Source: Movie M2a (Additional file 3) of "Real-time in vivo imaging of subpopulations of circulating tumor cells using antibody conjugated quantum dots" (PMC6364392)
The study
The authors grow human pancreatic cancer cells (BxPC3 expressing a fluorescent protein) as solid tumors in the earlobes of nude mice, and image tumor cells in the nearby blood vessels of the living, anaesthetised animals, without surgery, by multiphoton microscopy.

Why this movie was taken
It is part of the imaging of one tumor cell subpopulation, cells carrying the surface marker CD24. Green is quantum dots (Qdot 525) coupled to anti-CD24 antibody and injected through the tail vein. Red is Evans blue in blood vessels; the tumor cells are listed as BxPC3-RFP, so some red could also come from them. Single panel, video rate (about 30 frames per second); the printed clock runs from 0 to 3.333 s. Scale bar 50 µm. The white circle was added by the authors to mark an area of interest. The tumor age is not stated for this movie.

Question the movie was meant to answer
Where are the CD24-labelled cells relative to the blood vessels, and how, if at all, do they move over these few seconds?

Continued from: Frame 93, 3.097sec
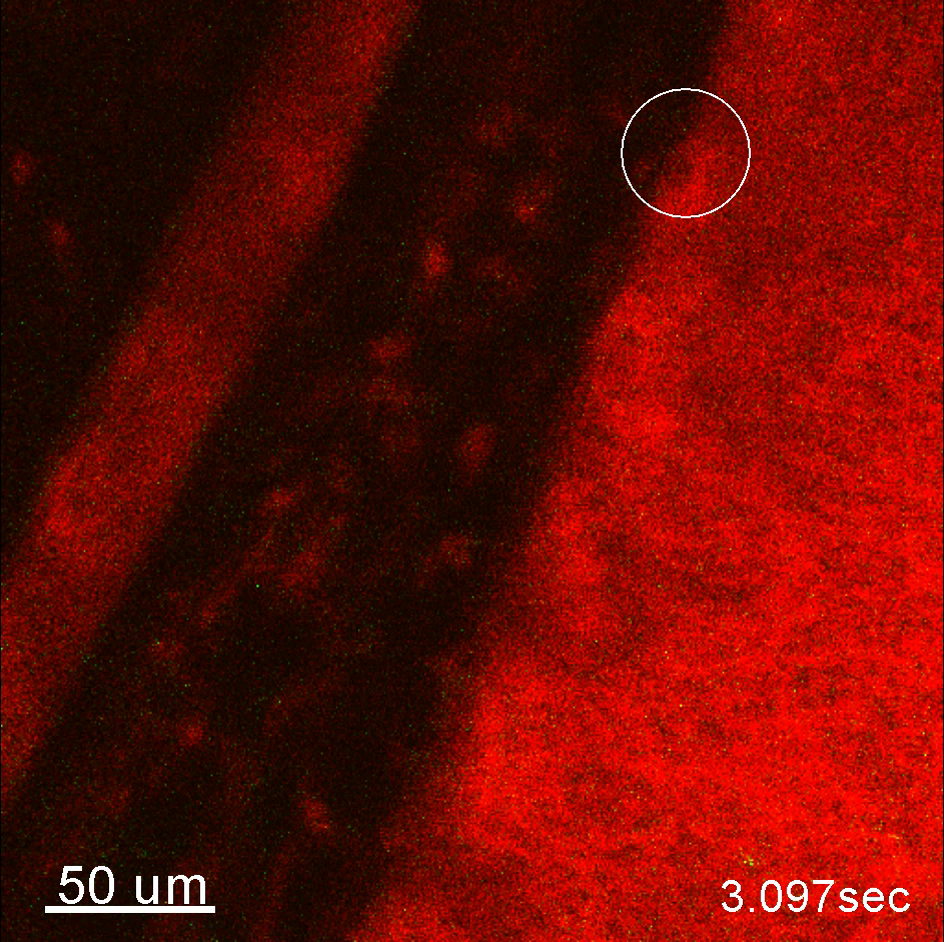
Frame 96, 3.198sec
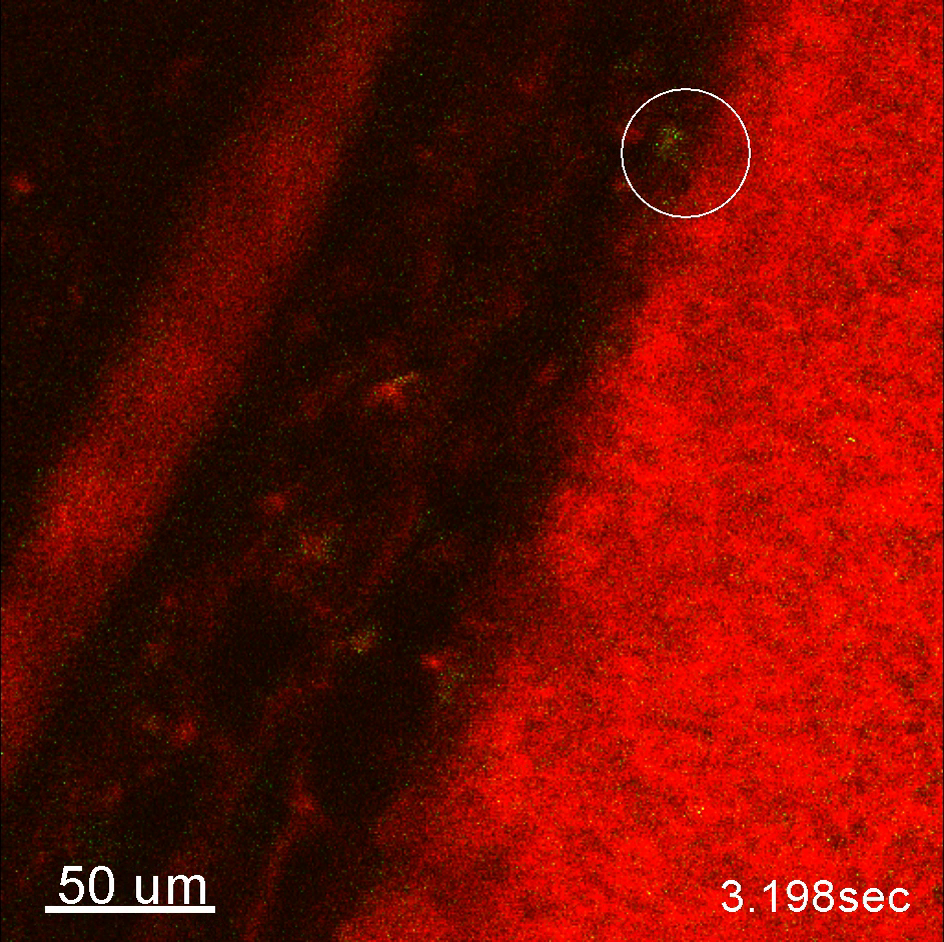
The ear tissue swings back from its second breath-like excursion and brings the circled CD24-labelled cell to nearly the same place, again showing that the cell was hidden rather than released. The other layer, probably deeper, persists through 3.131 s and starts to withdraw at 3.164 s. By 3.198 s the cell's quantum-dot patch, labelled spots between the vessels and the fine capillary network have returned together. Loss and return are about 0.13 s apart, as in the first jolt, which favours one repeating movement such as breathing. The large lumen's edge retreats up to about 9 µm, leaving a dim gap beside the cell, so it probably sits outside the lumen.

A compact quantum-dot-bright particle appears within the narrower vessel at 3.164 s only. This is the first hint that this vessel, whose flow was unknown, is perfused too, though one frame cannot prove transport. In the large lumen single bright particles appear at new sites in each frame, too far apart to link with confidence. The texture there coarsens as the tissue returns, which reports depth rather than flow.

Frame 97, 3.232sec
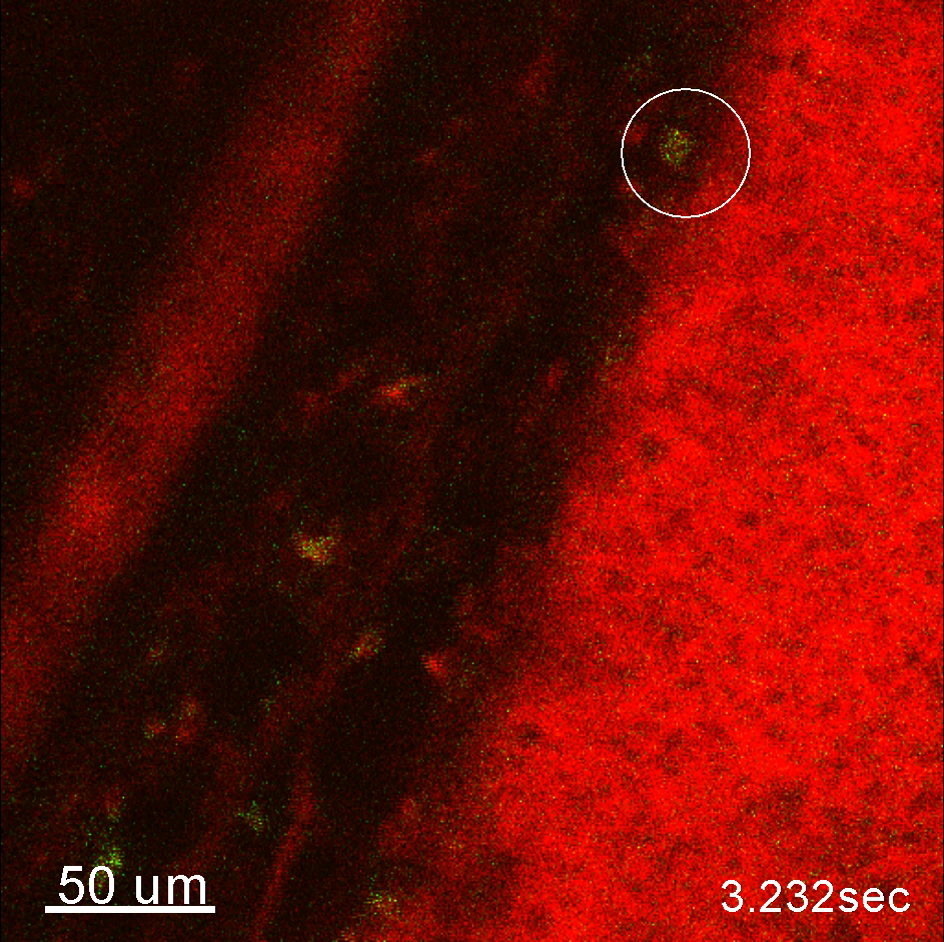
The ear tissue is completing its second breath-like return, and the CD24-labelled cells come back into focus as a group. The circled cell's loose scatter of quantum dots becomes a compact patch about 10 µm across. The large patch by the narrower vessel brightens sharply, and labelled spots near the capillary's lower end appear with the capillary itself. The first jolt ended in the same order, over a similar time, so the tissue probably passes through the same layers with each breath.

The circled cell shifts about 3 µm toward and along the large vessel, whereas neighbours between the vessels move only about 0–2 µm. The tissue therefore recoils unevenly, or a different part of the cell is now in focus; crawling could not be this fast.

The large lumen's edge retreats about 2–6 µm, and the fixed dark shadows return to their former sites, just as they did after the first jolt. They are anchored in the near wall's layer like the labelled cells, so their reappearance tracks depth and not blood flow. The bright particle seen in the lumen one frame ago is gone, probably carried off by blood or out of focus.

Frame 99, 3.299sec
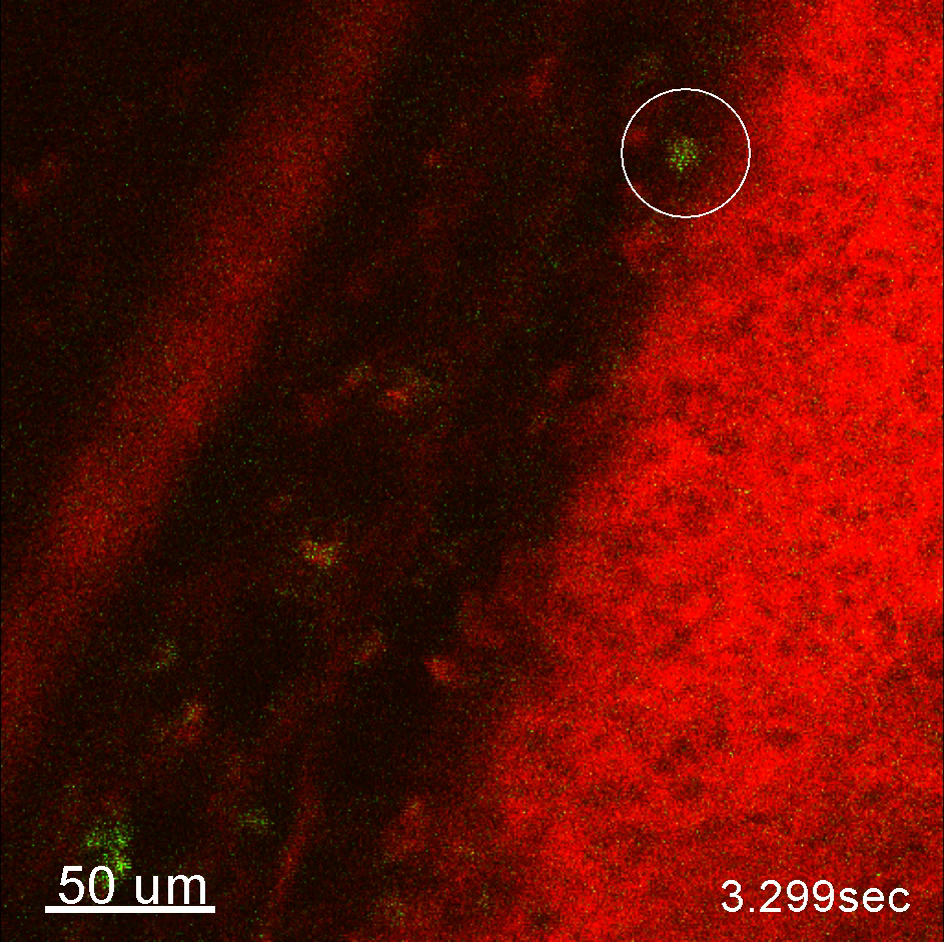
The ear tissue is settling after its second breath-like excursion, and the CD24-labelled cells are carried along with it rather than migrating. The circled cell moves about 2–3 µm toward and along the large vessel in 67 ms. Labelled and unlabelled spots between the vessels shift about 2 µm the same way, so this is passive recoil, slowing as it did after the first jolt. The cell's quantum-dot patch becomes more compact and the large patch by the narrower vessel fills out to nearly 20 µm, while a labelled patch at the large vessel's lower margin fades. Opposite changes again favour a small depth shift.

The large lumen's edge retreats roughly 2–7 µm, leaving the circled cell well clear of the blood, probably outside the vessel wall. More of the fixed shadows sharpen there as the near wall comes back into focus, with changing ones between them. With the movie nearly over, the circled cell has shown no resolvable movement of its own, though seconds are too short to exclude crawling.

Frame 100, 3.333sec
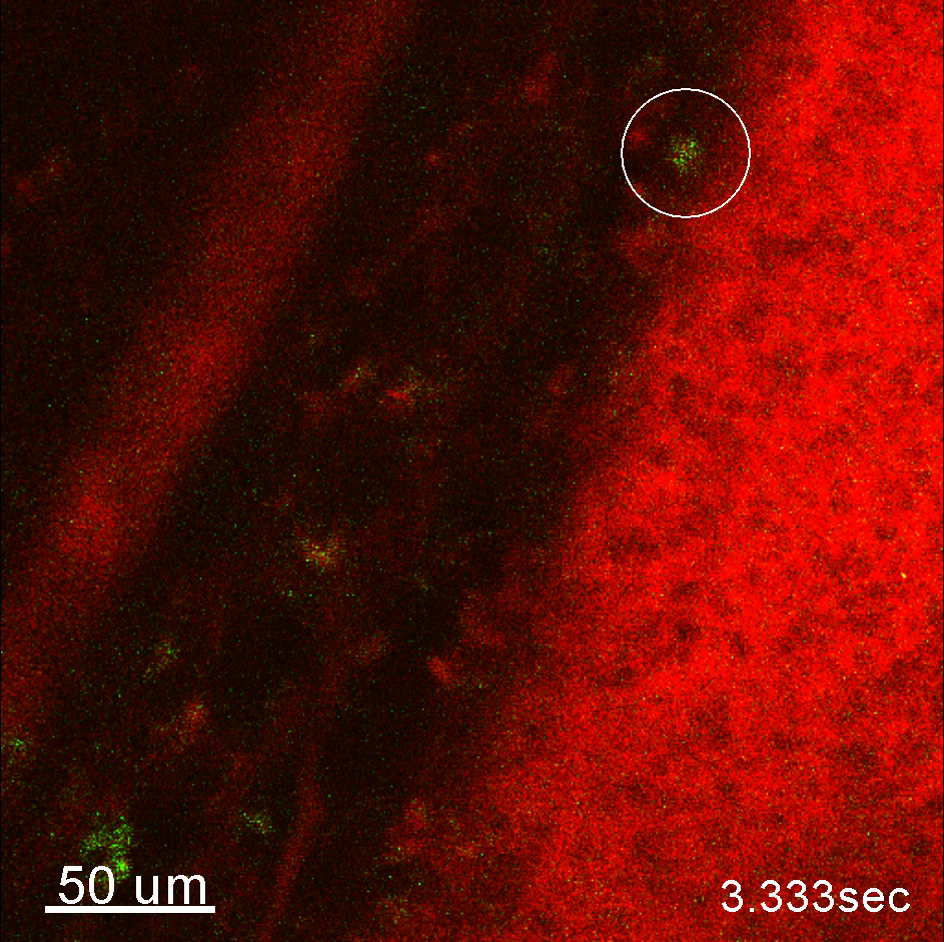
The ear tissue has nearly come to rest after its second breath-like movement, and the CD24-labelled cells rest with it. The circled cell and its labelled neighbours between the vessels move no more than about 1 µm in 33 ms, within the uncertainty of their grainy signal. A small labelled spot emerges at the narrower vessel's outer margin, so depth is probably still drifting; delivery of that spot by blood cannot be excluded from one frame.

In the large vessel, the fixed shadows are back almost as clearly as before, still at the sites they held at the start relative to the tissue. A bright particle about 2 µm across appears at a previously empty site. It is too small for a whole tumor cell, and probably arrived with the flow.

Over 3.3 s, the recognisable CD24-labelled cells thus stayed beside the vessels, probably outside the blood, and moved only with the tissue. Whether they are tumor cells or phagocytes holding quantum dots, and whether they crawl over minutes, remains open.

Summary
Blood flows through a large vessel in the tumor-bearing ear while CD24-labelled cells stay in the tissue beside it. Small bright particles carried in its plasma give the direction, along the vessel toward the end nearer the large labelled patch, at about 1–2 mm/s. One was followed for about 170 µm from 2.053 to 2.222 s. Part of the dark shadow pattern in the Evans blue changes in every frame, as moving blood cells would, but dozens of shadows keep their sites for the whole movie and shift only with the tissue. The circled cell, about 10 µm across, creeps about 4 µm by 0.269 s, most of it shared with its neighbours, then slows and is nearly still by 1.144 s.

Around 1.35–1.58 s a jolt carries the tissue through the focal plane. The circled cell and other labelled cells vanish at 1.414 s and return by 1.548 s. A second jolt follows at about 3.03–3.3 s, with a similar loss at 3.063 s and return by 3.198 s. Repetition about 1.7 s apart suggests slow breathing. Bright particles pass mainly from 1.717 s onward, singly or in small groups. From first to last frame the circled cell shifts about 4 µm, and its neighbours shift about as far in the same direction, so its displacement is passive.

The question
The movie answers this partly. The recognisable CD24-labelled cells lie in tissue between and beside the vessels, with the circled one close to the large lumen but probably outside it: a dim gap separates them at 0.000, 1.582 and 3.333 s. The authors title an enlarged view of this site a circulating tumor cell on the vessel's sidewall. Contact with the outer wall is possible, but attachment inside the lumen is not shown, because the vessel edge moves with focal depth. The cells show no resolvable movement of their own; their shared shifts, and their loss and return at 1.380–1.548 s and 3.063–3.232 s, fit tissue motion. I saw no whole labelled cell travel in blood or enter it. A few seconds cannot exclude crawling, and neither channel proves these are tumor cells.

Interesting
1. Particles about 2–4 µm across move with the blood in the large lumen, for example at 1.717–1.784, 2.053–2.222 and 2.996–3.097 s, and one appears in the narrower vessel at 3.164 s. A companion movie by the authors labels small bright objects moving in a vessel as CD24-positive cells. Here they could be quantum-dot clumps, labelled fragments, debris or cells cut at their edge. I am confident they are carried by blood, but not of their identity. Isotype-control quantum dots, tumor-free mice and blood sampling would help.

2. Dozens of unlabelled shadows about 5–8 µm across stay fixed over the large vessel, disappear when focus leaves the labelled layer, and return to the same places. They could be leukocytes or red cells stuck to the near wall, or nuclei of wall or overlying cells. Confidence is high that they do not flow and low for their identity. Leukocyte, endothelial and nuclear labels with a depth stack would tell.

3. Spots 6–10 µm across emerge at 1.447 and 3.097 s with Evans blue or RFP signal but little quantum-dot signal. They could be CD24-negative tumor cells, tumor cells the antibody did not reach, phagocytes holding dye, or capillaries in cross-section. My confidence in any one is low. Spectral separation and macrophage labelling would test this.

4. In both jolts the circled cell shifts more than its neighbours and both vessels look wider. A deeper focal plane explains the widening best; uneven tissue deformation is possible. Respiratory recording with rapid volume imaging would separate them.

